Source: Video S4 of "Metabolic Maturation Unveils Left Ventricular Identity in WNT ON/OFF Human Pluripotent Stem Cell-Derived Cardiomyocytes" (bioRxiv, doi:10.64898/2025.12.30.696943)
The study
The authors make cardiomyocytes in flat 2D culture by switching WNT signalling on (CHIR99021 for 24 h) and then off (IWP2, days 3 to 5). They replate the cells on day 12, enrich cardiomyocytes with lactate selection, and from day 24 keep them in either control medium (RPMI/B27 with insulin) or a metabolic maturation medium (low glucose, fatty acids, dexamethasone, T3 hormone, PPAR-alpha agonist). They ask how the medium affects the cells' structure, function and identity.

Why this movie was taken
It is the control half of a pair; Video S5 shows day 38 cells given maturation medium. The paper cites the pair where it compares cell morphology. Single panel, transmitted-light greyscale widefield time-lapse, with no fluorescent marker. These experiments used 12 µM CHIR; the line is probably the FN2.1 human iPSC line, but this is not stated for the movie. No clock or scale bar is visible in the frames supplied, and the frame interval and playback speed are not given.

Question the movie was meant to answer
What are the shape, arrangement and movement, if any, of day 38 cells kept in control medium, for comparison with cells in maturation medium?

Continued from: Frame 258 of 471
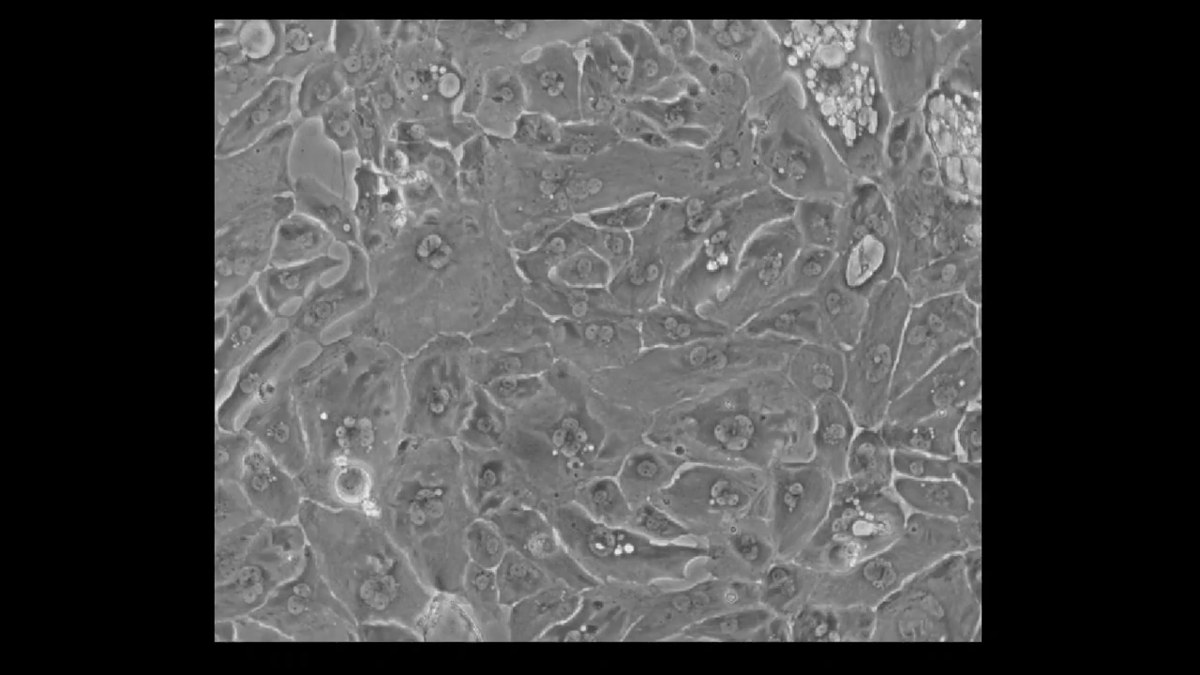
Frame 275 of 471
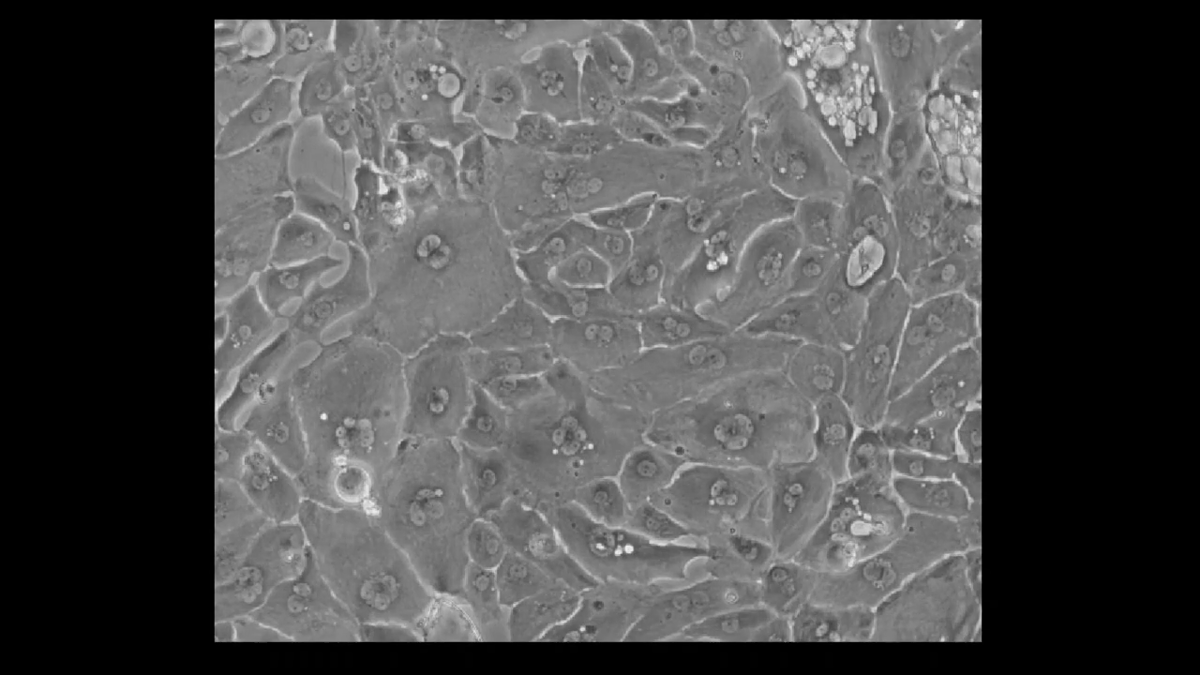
The sheet takes this contraction through its peak and back to rest, again relaxing cell by cell. Folds are deepest around frames 261 to 264 and ease by 267, when the large cell above the ringed round body is already smooth. Most cells are flat by about 272.

The cell beside the bright oval body and the narrow cell between the two vesicle-filled cells behave differently: both were folded early, by 254, and both are still creased at 269, clearing only by about 272. Their contraction is therefore longest, whereas the central multinucleate cell's late folding and late smoothing look more like a delay. The cell below the nearer vesicle-filled one folds and eases with the majority, leaving only faint shading by 275. In a model of coupled cardiomyocytes, strong gap-junction coupling evened out action-potential duration but not calcium transients or shortening [PMC12259345], so cell-specific calcium handling or mechanical recoil is a likelier cause here, though neither is measured.

Cell borders and nuclear clusters return to their resting arrangement.

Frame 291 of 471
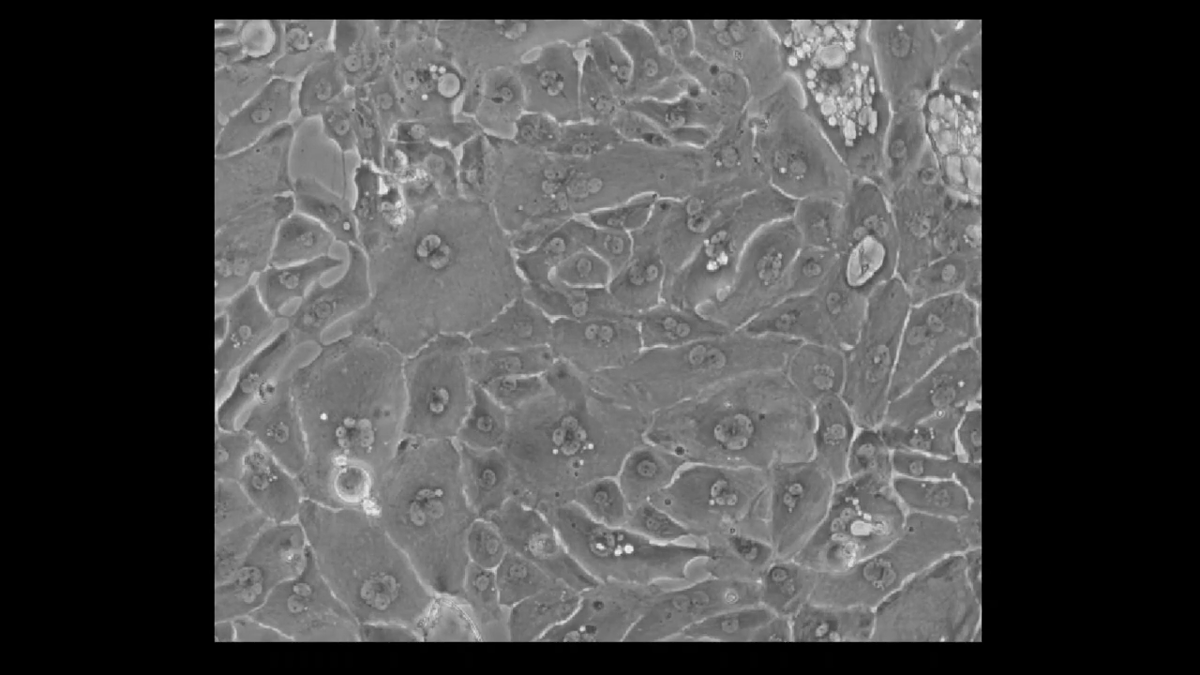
The sheet rests between beats, with no visible contraction from frame 275 to 291. The central multinucleate cell, the cells beside the bright oval body and the binucleate neighbour of the large cell above the ringed body all stay flat, and borders hold position. Relaxation has a faint tail: residual shading around the nucleus of the cell below the nearer vesicle-filled one, and beside the nuclei of the central cell, keeps fading until about 280 to 283 and is steady after that. This may be slow viscoelastic recoil or the last of calcium removal.

Again no cell twitches alone, as expected if gap junctions hold neighbours together electrically while resting calcium stays low enough to keep myosin largely off actin. Slow pacemaker depolarisation may be under way here or outside the field, but it would not show without a voltage signal. With the last onset near 254 and a cycle near 51 frames, the next contraction should begin around frames 303 to 307, so this quiet fits the steady rhythm.

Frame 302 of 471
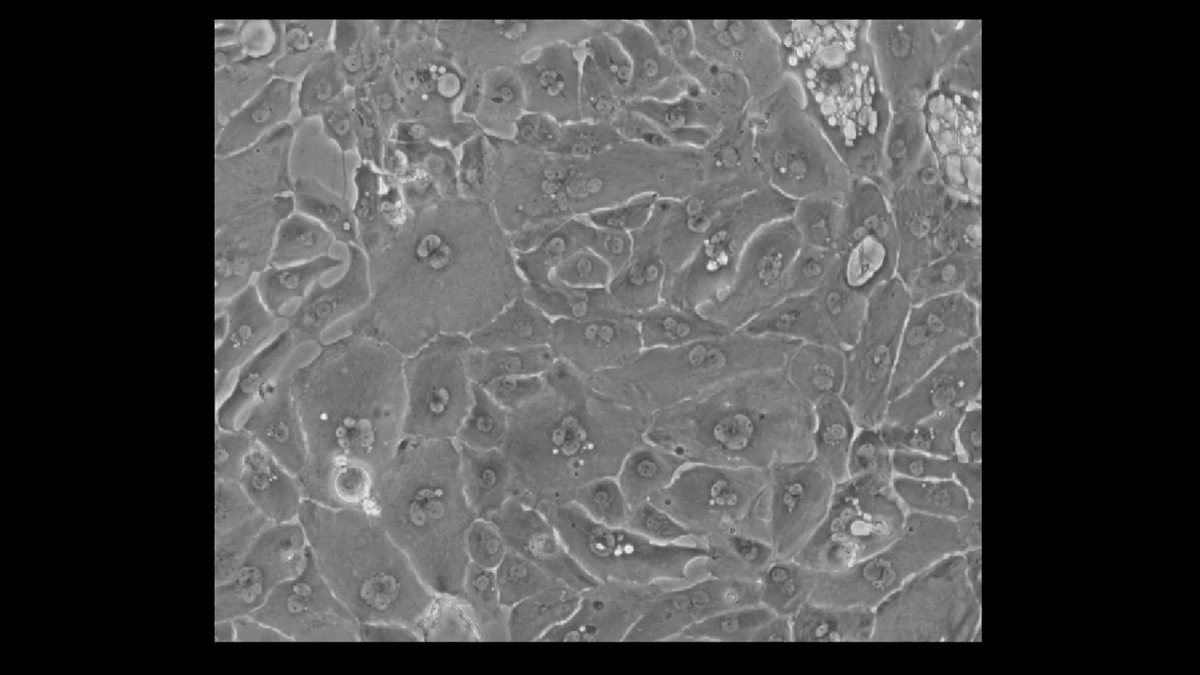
The sheet is still in diastole, with no visible contraction from frame 291 to 302. Even the cells that folded early in previous beats, beside the bright oval body and between the vesicle-filled pair, stay flat around their nuclei, so no early mechanical activity can be seen ahead of the expected beat.

Most cells had flattened by about frame 272, so the rest has now lasted roughly 30 frames, within the range of earlier rests. The absence of a beat by 302 does not contradict the predicted window of 303 to 307. If the rhythm holds, the membrane of the pacemaking cells, here or outside the field, is probably nearing threshold, but contraction shows only after calcium has entered and reached the myofilaments, so this approach is invisible here. Unchanged borders and nuclear clusters again show that the resting arrangement is stable.

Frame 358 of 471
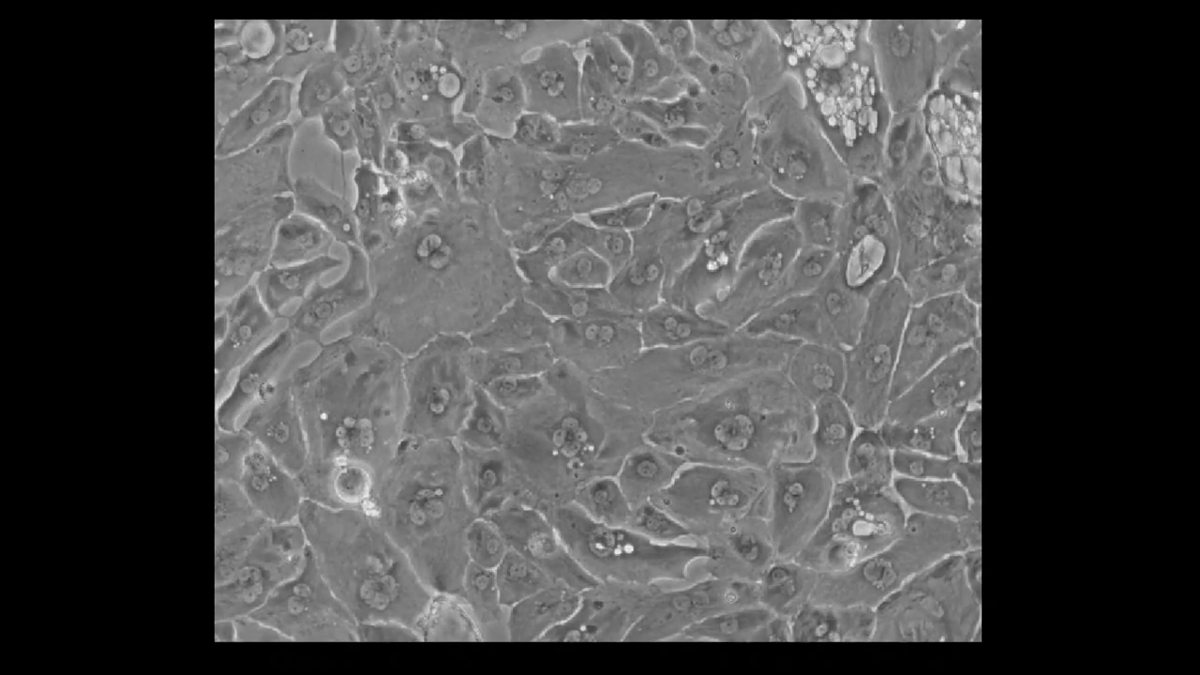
The sheet fires the predicted beat, rests, then starts another. That beat begins near frames 304 to 305; cells are deeply creased at 311, mostly smooth by 321 and flat from 330 to 349. The next begins near 354 to 355, and the cells are folding by 358. Cycles so far last 49 to 53 frames, averaging about 51, with no clear trend toward faster or slower beating. Such steadiness suggests that ion channels and calcium stores reset similarly after each beat, though neither is measured.

At 358 the cell beside the bright oval body and the narrow cell between the vesicle-filled pair are already folded, as is the binucleate neighbour of the large cell above the ringed body, while the central multinucleate cell is almost flat. Its nuclei have shifted by then, so its late folding, now seen repeatedly, favours a lasting difference in how it loads or buckles, though slower force development is not excluded. The large cell above the ringed body also shows dark dimples, so it relaxes early without obviously starting late, consistent with a shorter contraction. Borders and nuclear clusters keep their arrangement.

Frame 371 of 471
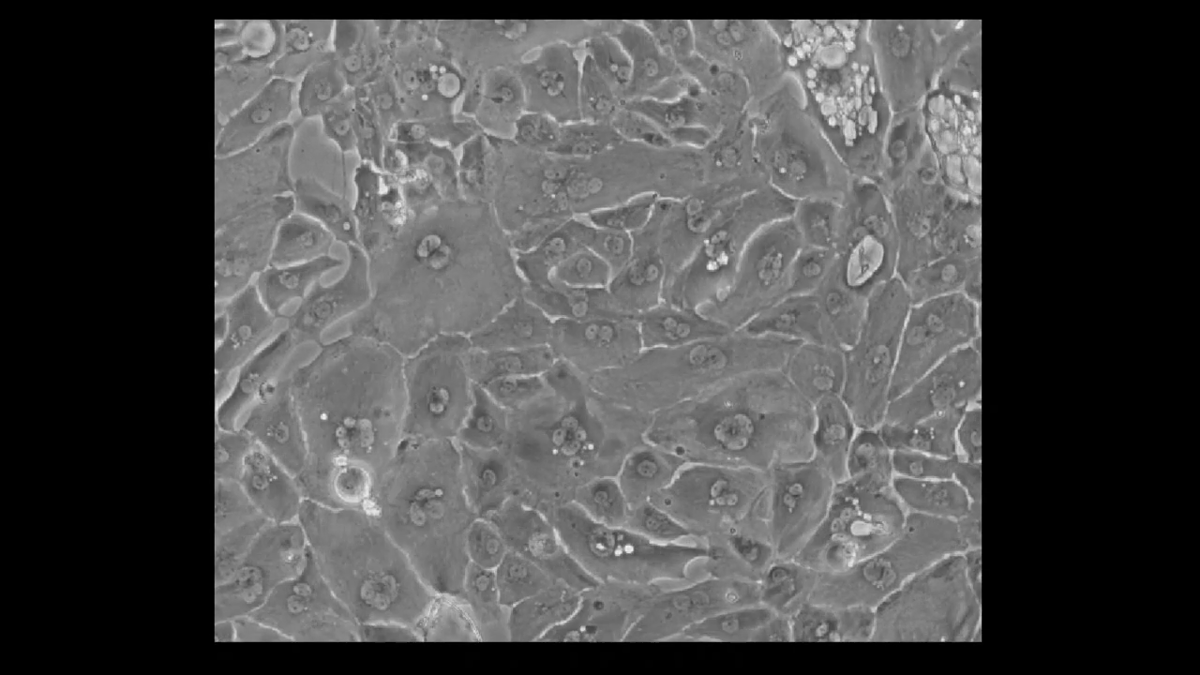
The sheet takes this beat through its plateau and back nearly to rest. Folds deepen by frames 360 to 362 and hold to about 367. The large cell above the ringed round body then goes from deeply creased to almost smooth by 368 to 369, while its binucleate neighbour still has folds that clear only by 371. The central multinucleate cell, almost flat at 358, gains folds radiating from its nuclear cluster, keeps them to 369 and retains traces at 371. Its folds thus come late and leave late again.

The large cell's quick smoothing after a long hold need not mean that force vanished equally fast. Its surface may stay buckled until myosin tension falls below a threshold, then spring flat, so folds mark contraction but do not measure force.

The very broad cell keeps its streaks and marginal dimples at 368, when the large cell is already smooth, and loses them by 370 to 371, together with the binucleate neighbour. Pull from the large cell alone therefore does not explain its folding; weak contraction of its own, or pull from other cells still contracting, fits better.

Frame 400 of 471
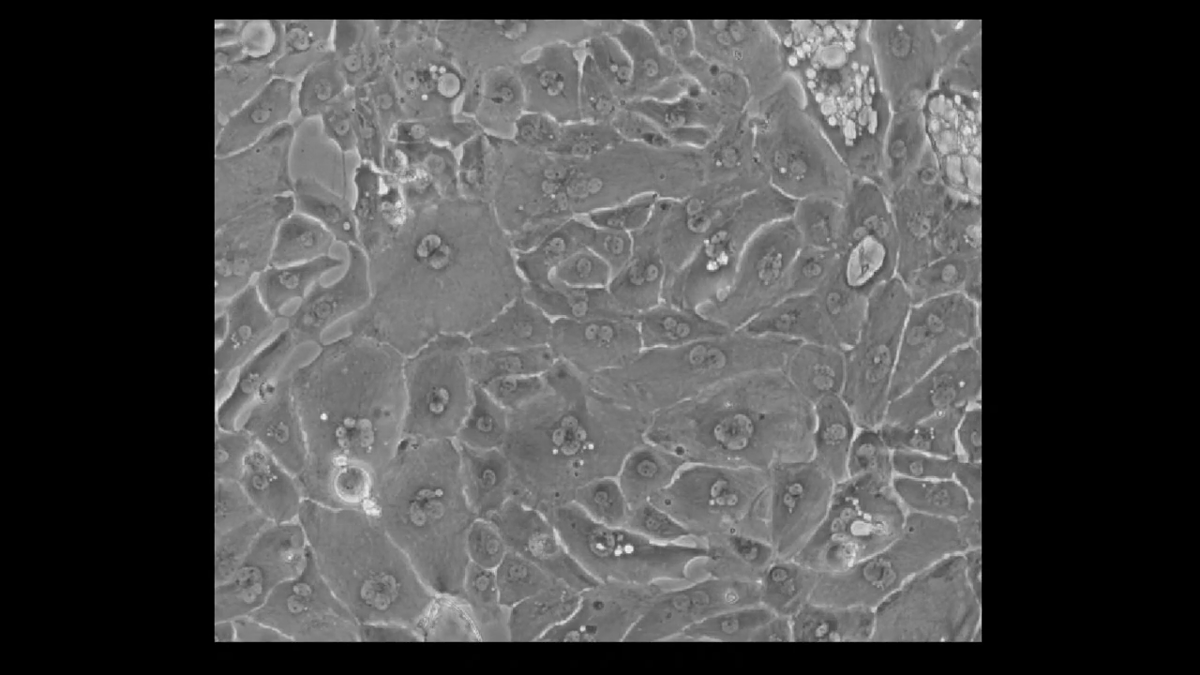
The sheet returns fully to diastole and stays there, with no new beat visible by frame 400. The main folds had already gone by 371, but faint shading beside the nuclear cluster of the central multinucleate cell, and in the large rosette-bearing cell to its side, fades more gradually until about 385, and the central nuclei and the bright oval body creep slightly toward their resting places over the same frames. Relaxation therefore seems to have a fast phase and a slight slow tail. The fast phase probably reflects myosin releasing actin as calcium falls; the tail could be viscoelastic recoil of the cytoskeleton and attachments, or the last calcium removal by SERCA and the sodium-calcium exchanger.

The cells that usually fold early, beside the bright oval body and between the vesicle-filled pair, remain flat at 400. With the last onset near 355, cycles of 49 to 53 frames put the next at about 404 to 408, so the silence fits a steady rhythm and gives no sign of marked quickening. Borders and nuclear clusters keep their resting arrangement.

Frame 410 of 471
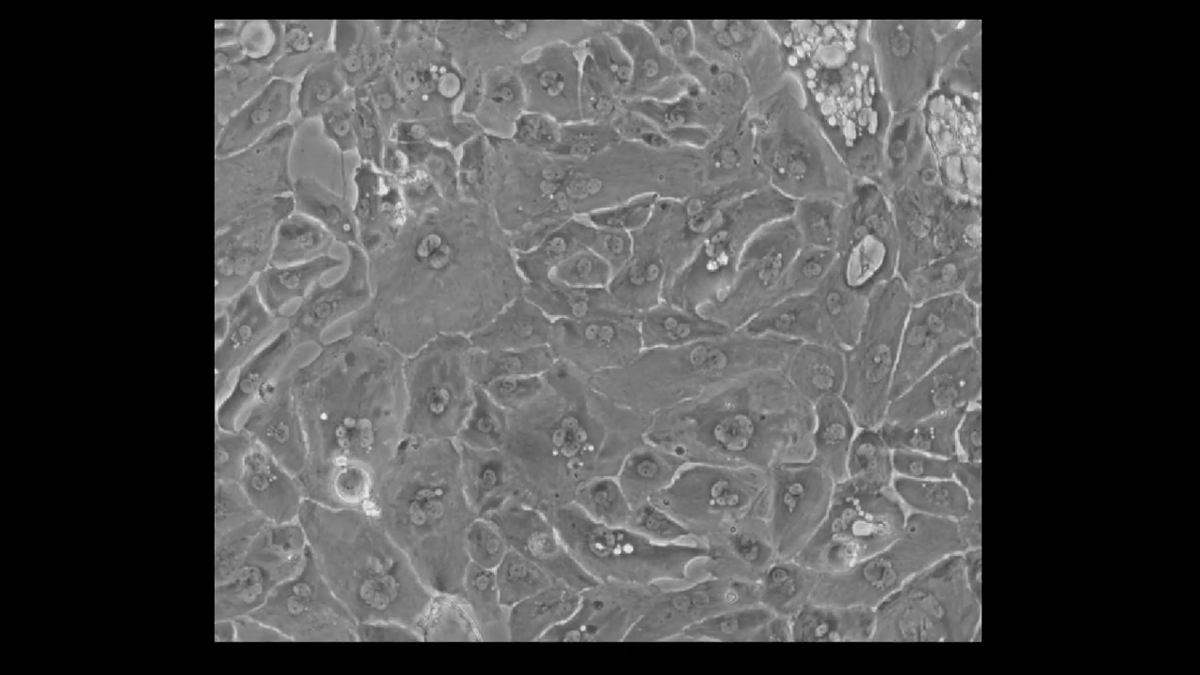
The sheet starts its next contraction inside the predicted window. Its cells are still flat at frame 405; by 408 oblique streaks cross the cell beside the bright oval body, and by 410 these deepen while relief spreads to the narrow cell between the vesicle-filled pair and to cells across the field. From the onset near 50, seven cycles average about 51 frames, and the four since 205 average the same, so the rate is neither rising nor falling.

The large cell above the ringed round body is already dimpled at 410, while the central multinucleate cell remains nearly flat, repeating its late folding. Its nuclei, however, have shifted by 408, as early as any movement in the field, so excitation need not reach it late. Either neighbours pull it before its own force builds, or it contracts on time and its surface buckles only under more tension. Because distant cells fold within a few frames, with no direction of spread, excitation probably crosses the field quickly through gap junctions.

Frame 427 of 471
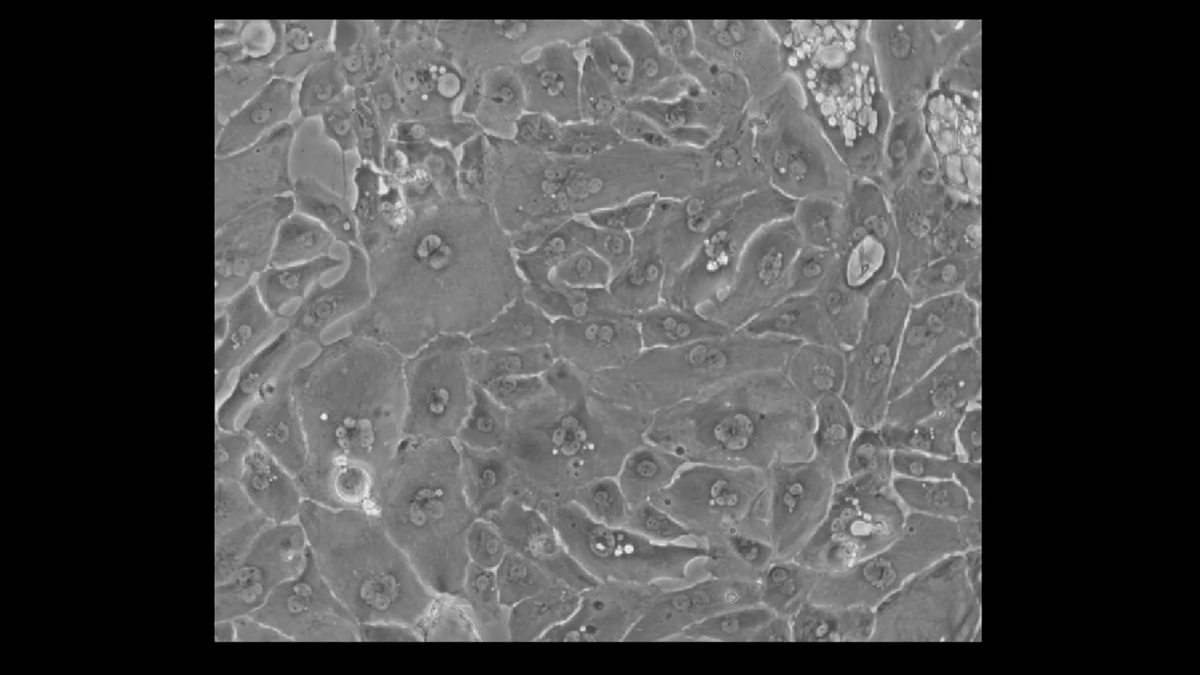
The sheet carries the beat that had begun by frame 408 through its plateau and back almost to rest. Folds deepen to about 416 and hold to about 419 to 421. Between 420 and 422 the large cell above the ringed round body goes from creased to nearly smooth. The central multinucleate cell, almost flat at 410, has strong folds around its nuclear cluster from about 416 to 423, traces at 424 and little at 427. The cell beside the bright oval body and the cell below the nearer vesicle-filled one also clear between 422 and 427.

This beat lasts about 17 frames, as do earlier ones, so cells contract for roughly a third of each cycle. Folds take at least as long to build as to disappear, the reverse of a typical cardiac twitch, in which relaxation is the slower phase; the buckled surface probably needs high tension to form and snaps flat once tension drops, so fold timing is only a rough guide to force. Borders and nuclei return to place, so recoil remains elastic.

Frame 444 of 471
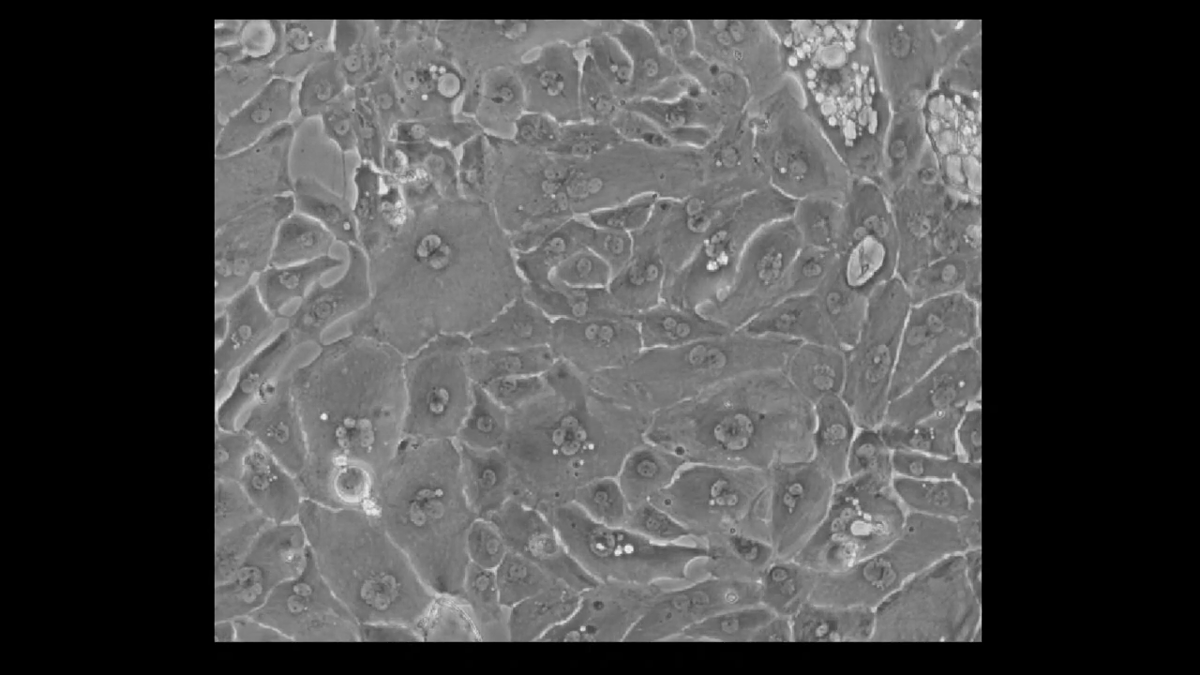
The sheet rests again, with no visible contraction from frame 427 to 444. The central multinucleate cell, the large cell above the ringed round body and its binucleate neighbour all stay free of folds, and no cell twitches alone. The slight slow tail of relaxation seen at the previous rest returns: faint shading beside the central cell's nuclei and below the nearer vesicle-filled cell fades until about 440, and the bright oval body creeps the last small distance to its resting place. The ringed round body shows almost no such tail, so it differs from place to place.

Some borders, such as those around the binucleate neighbour, stay finely scalloped through the rest, so current contraction does not cause this shape. In other cardiomyocyte cultures, myofibrils anchored at adherens junctions can pull borders into such zigzags; here that is a guess, since neither structure is resolved.

With the last onset between 405 and 408 and a cycle near 50 to 51 frames, the next beat should begin around 455 to 459, so this quiet fits the rhythm.

